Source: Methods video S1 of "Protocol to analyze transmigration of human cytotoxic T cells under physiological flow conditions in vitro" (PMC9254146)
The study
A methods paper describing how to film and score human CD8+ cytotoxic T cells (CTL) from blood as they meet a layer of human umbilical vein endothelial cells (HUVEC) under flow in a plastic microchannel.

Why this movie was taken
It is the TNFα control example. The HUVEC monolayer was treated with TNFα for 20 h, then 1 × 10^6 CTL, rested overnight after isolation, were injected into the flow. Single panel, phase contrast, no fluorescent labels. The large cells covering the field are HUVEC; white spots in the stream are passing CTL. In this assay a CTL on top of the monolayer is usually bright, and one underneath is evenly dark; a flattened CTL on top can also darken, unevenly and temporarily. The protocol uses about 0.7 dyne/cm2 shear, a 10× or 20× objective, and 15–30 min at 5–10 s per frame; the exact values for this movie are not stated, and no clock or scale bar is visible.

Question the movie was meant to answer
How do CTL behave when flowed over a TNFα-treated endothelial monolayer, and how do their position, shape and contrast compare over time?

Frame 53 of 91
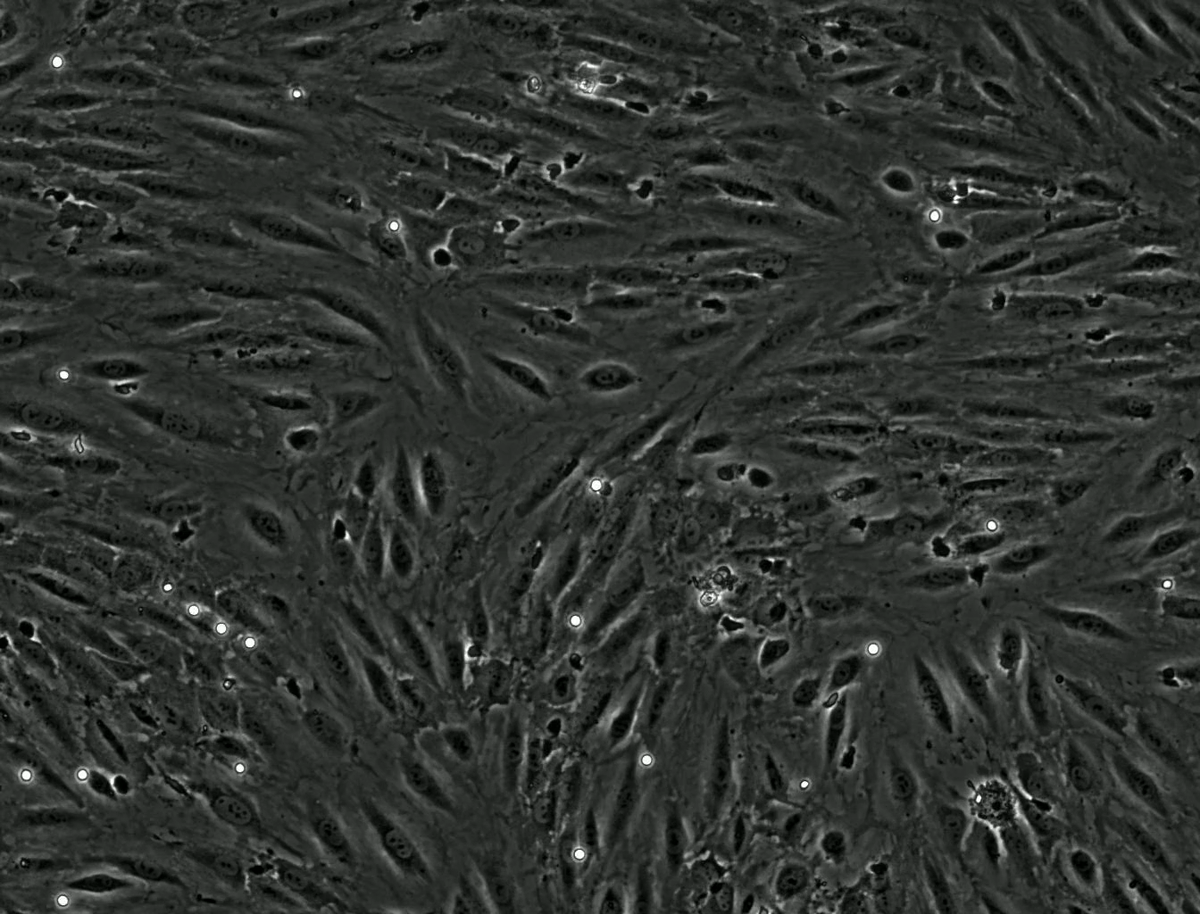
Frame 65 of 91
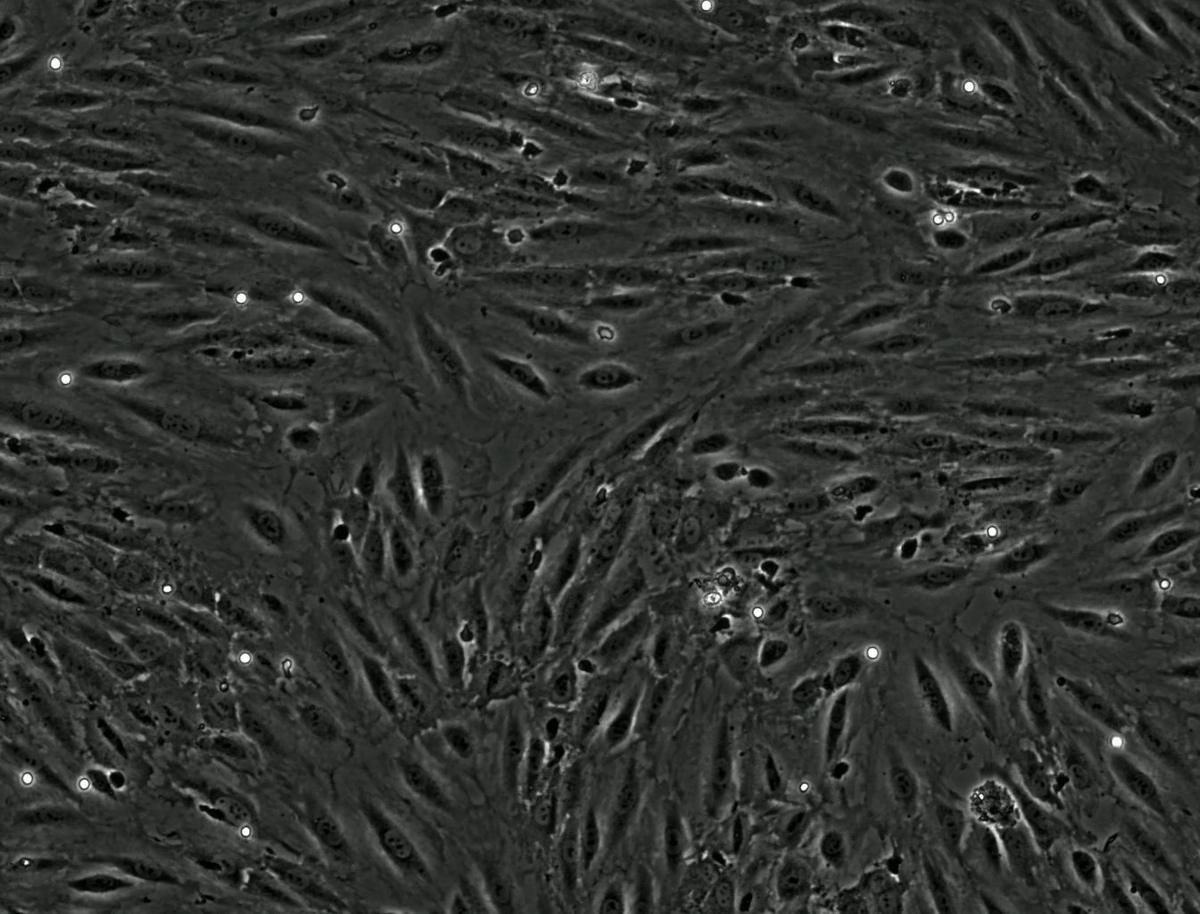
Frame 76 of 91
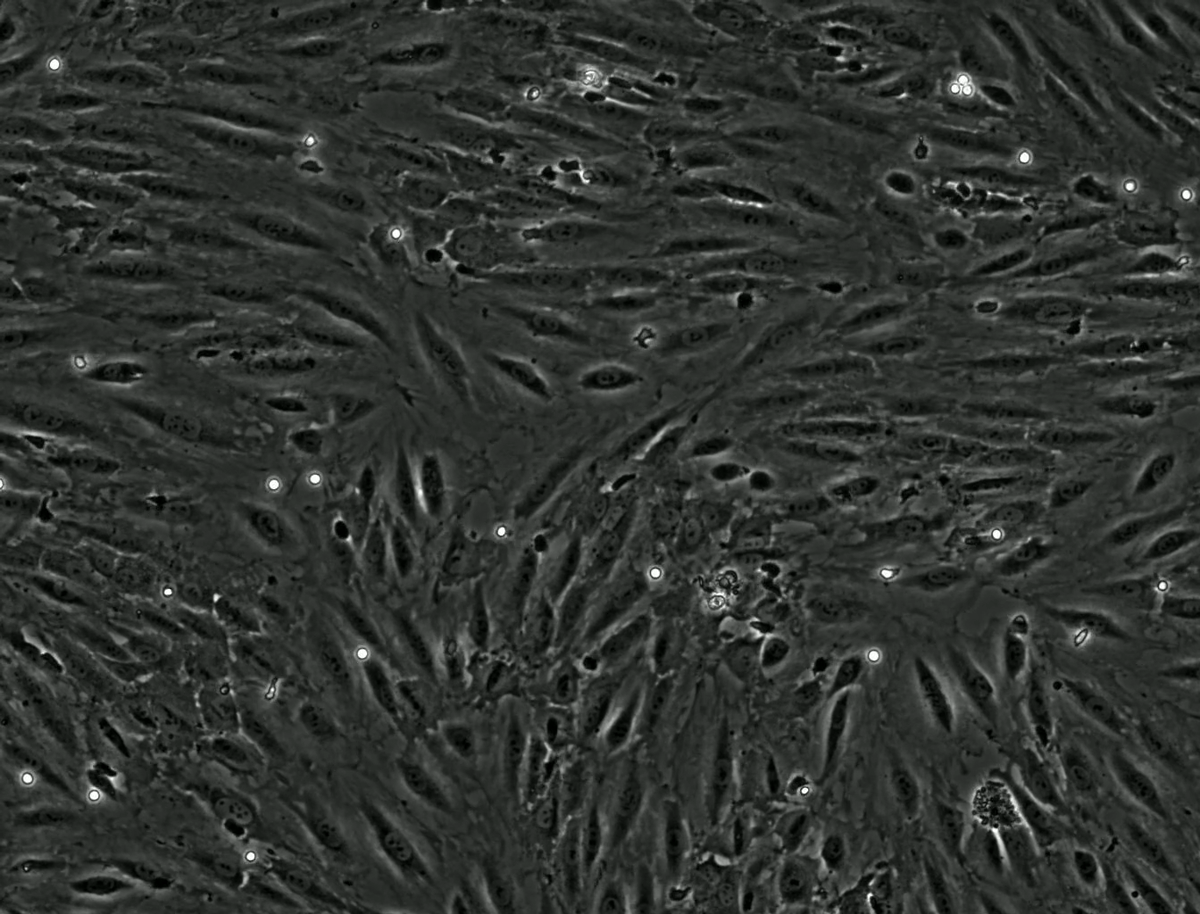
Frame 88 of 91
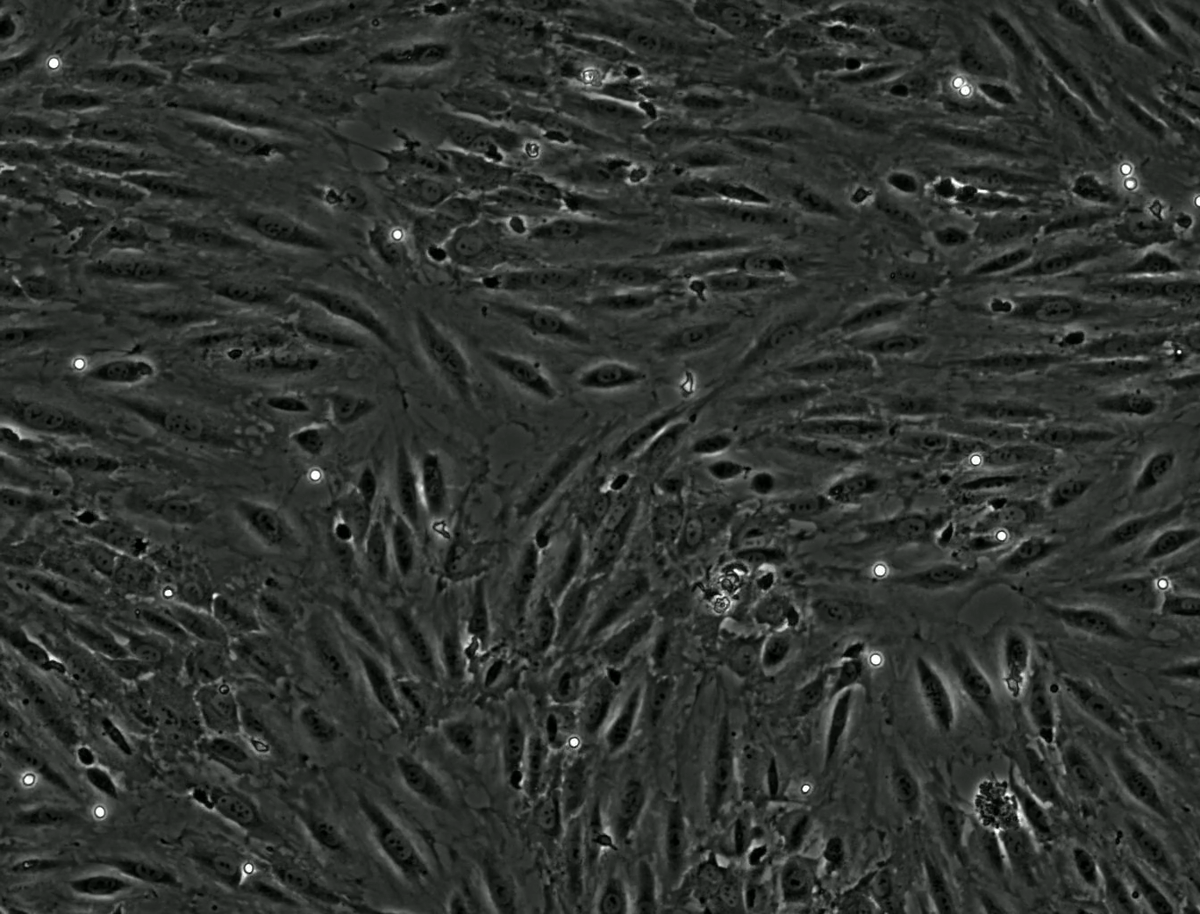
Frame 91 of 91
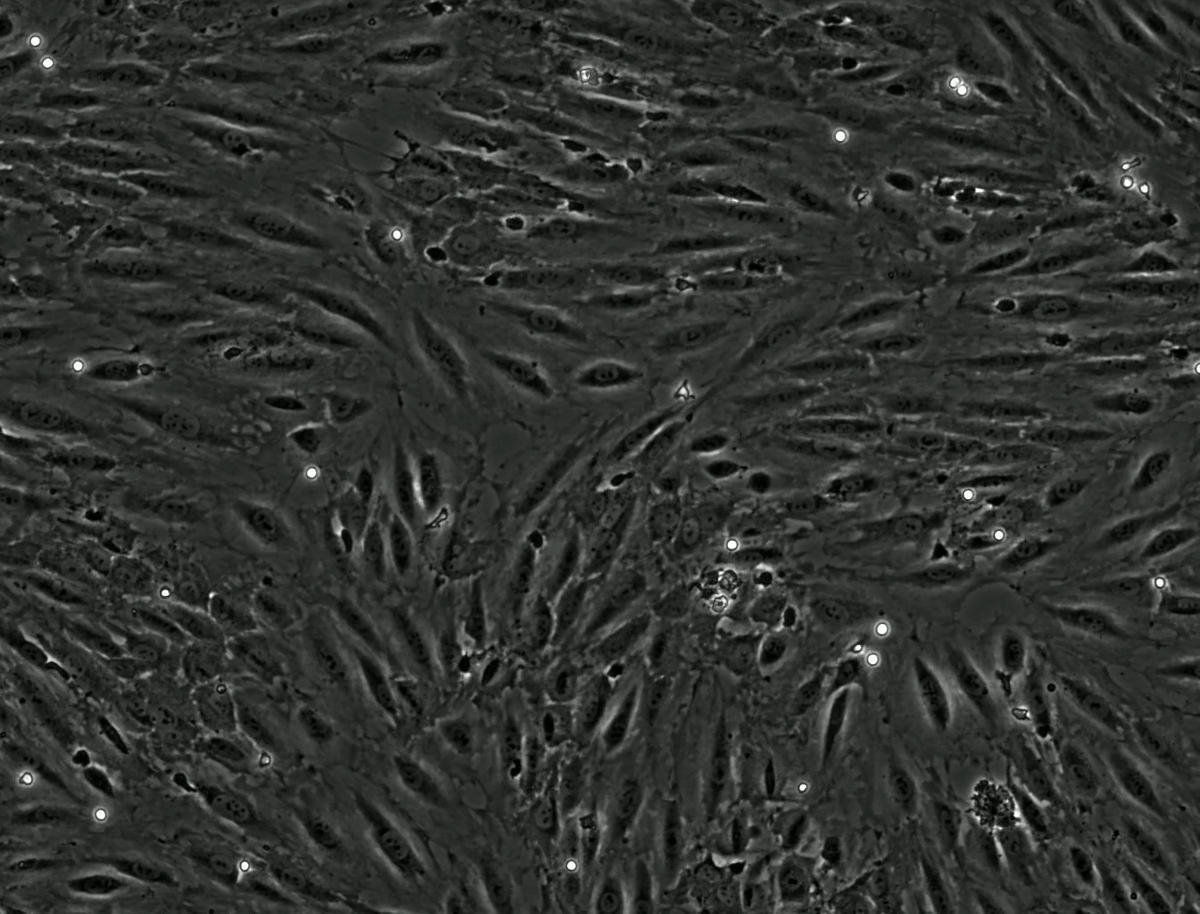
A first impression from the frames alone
Two long-dark CTL brightened when a sliding round CTL arrived next to them. At the fan edge, a dark CTL was touched by a round one around frame 53, showed a bright edge at 55, was pale at 57-60, and was dark again from about 62. At the spindle HUVEC, a body stayed dark from about 57 to 88. A compact bright form stood there at 91, the frame in which a sliding CTL had arrived within about a diameter. If causal, contact or local shear change may make a flattened CTL contract, which would place those dark cells on the flow side, since a CTL under an intact sheet should be shielded from collision. The notes report the re-brightenings but do not treat collision as a trigger. Two coincidences could be chance, and other dark CTL brightened with no visible partner.

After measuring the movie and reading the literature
Collisions do not make dark T cells brighten
Two dark T cells did change brightness near a passing round T cell, but one began before the visitor arrived and the other stayed dark after contact, and only 1 of 18 brightenings in the film had a round cell close by just before it, so the collision idea fails; five dark cells did turn fully bright, for reasons this film cannot settle.

No test here can show cause or the depth of a cell, and the test meant to separate resurfacing from rounding up came out mixed.

In this assay a round T cell on the endothelium is bright and one beneath is dark, but a flattened cell on top can also darken. The first reader proposed that two dark cells turned bright because a sliding round cell bumped them.

At the fan edge a round cell does overlap the dark one at frame 53. The dark cell is as dark as before at 54. Through 56-60 it elongates beside a bright crescent, but its body stays dark, and a crescent was there before contact. Its body greys only at 64-66, with no detected round cell within 300 pixels. A round cell had also touched it at frame 48 without effect.

At the spindle cell, one tracked dark cell does become bright: a spot grows inside its outline from 89, so it is not a new arrival. The slider was then still about five diameters away and never touches it. The dark cell had crawled beside a long-held round cell several frames earlier.

Over the film, 1 of 18 brightenings had a round cell within 24 pixels in the five frames before, against 6% of all windows. Of 41 arrivals, 1 was followed by brightening, against 1.4 by chance. At 30 pixels it was 2 of 62 against 1.0, leaning to the claim but not significantly. Contacts are few and tracks imperfect, so a weak effect is not excluded. The argument that collision places these cells on the flow side falls; their level stays open.

The source paper already says flattened T cells turn dark and later bright, and one does so in its ICAM-1-blocked movie with no round cell in view. Its text returned no passage on collisions, and its figures do not plot re-brightening.

A by-product remains. Five dark crawling cells turn saturated bright, starting at one edge; a sixth was dropped because it had been bright shortly before. All five were dark for 15-25 counted frames, longer than the one flattened cell in the blocked movie. That could be resurfacing, which the protocol says does not happen. Against it, a sizeable dark body beside a bright spot is clear in only two of five, one cell shows a dark form again within two frames, and the comparison cell also shows an off-centre spot. I favour flattened cells rounding up, at more than two to one. What is new is small: five conversions in one control film, where the protocol calls them very rare. Reverse crossing is known for other leukocytes (abstracts), and T cells cross blood endothelium both ways in another assay (abstract).

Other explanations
(1) Collision or local shear change makes an apical CTL contract: about 3%; against it, onset before arrival (B) and no response at 48 and 54 (A). (2) The body at 91 is a new third cell: under 3%; the spot grows inside the tracked outline. (3) The long-held round CTL triggers site B: about 4%; it was within 22-24 px for several frames first, and 4 of 5 conversions had no such neighbour. (4) Nature of the 5 conversions: (a) flattened apical CTL rounding up, the source paper's own category, about 70%; (b) transmigrated CTL resurfacing, about 25%. For (b): 15-25 dark frames counted before conversion with no body showing 5 or more bright pixels (5 of 5), against about 5 dark frames in the known flat CTL of mmc10; a bright spot starts at one edge in the pictures. Against (b): measured coexistence of a sizeable dark body with a bright spot in one frame is clear in only 2 of 5 (595,326 at f62: 53 dark, 20 bright; 853,650 at f90: 61, 66) and weak in the others (34 and 13; 70 and 6; no such frame at 1186,494); 1186,494 shows a dark form again at 64-65 and 595,326 a thin dark-outlined form by about 71, as expected of an apical cell changing shape; mmc10 itself shows an off-centre bright spot at 12-14; mmc10 is one cell, with repeated frames and unknown interval; the paper says transmigrated CTL do not resurface.

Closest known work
Nearest opened: PMC9254146, the source: same assay, already reports dark CTL turning bright again; it names no collision trigger in the passages found. What is left as new is only 5 such conversions in one plain TNFα control film, a condition where it calls them very rare. Also opened by keyword: PMC11861662 (T cells on TNF-activated HUVEC under flow, transmigration scored by stepwise darkening; no re-brightening in the passages found), PMC8167051 (neutrophils crawling beneath endothelium; no return to the top in the passages found), PMC6460670 (T cells under flow, four behaviour classes; no neighbour effect in the passages found). Abstracts only: PMC5431648 (T cells cross blood endothelium similarly in both directions), PMC4504024 and PMC4956249 (reverse crossing by neutrophils and monocyte-derived cells).

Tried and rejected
First contact test (0 of 38 contact cell-frames versus 67 of 2784) set aside: its rule missed site B and counted fringes and repeated frames; a check replaced it and finds site B. First disc detector missed discs merged with halos at 48 and 53; a check's finds both. A sixth conversion (1060,194) was dropped after a check. The focal-versus-even brightening test came out mixed (clear in 2 of 5) and no longer carries the resurfacing case. The mobile-dark count in unstimulated mmc2 is inflated by HUVEC motion and unused. Third cell and stage jitter rejected.

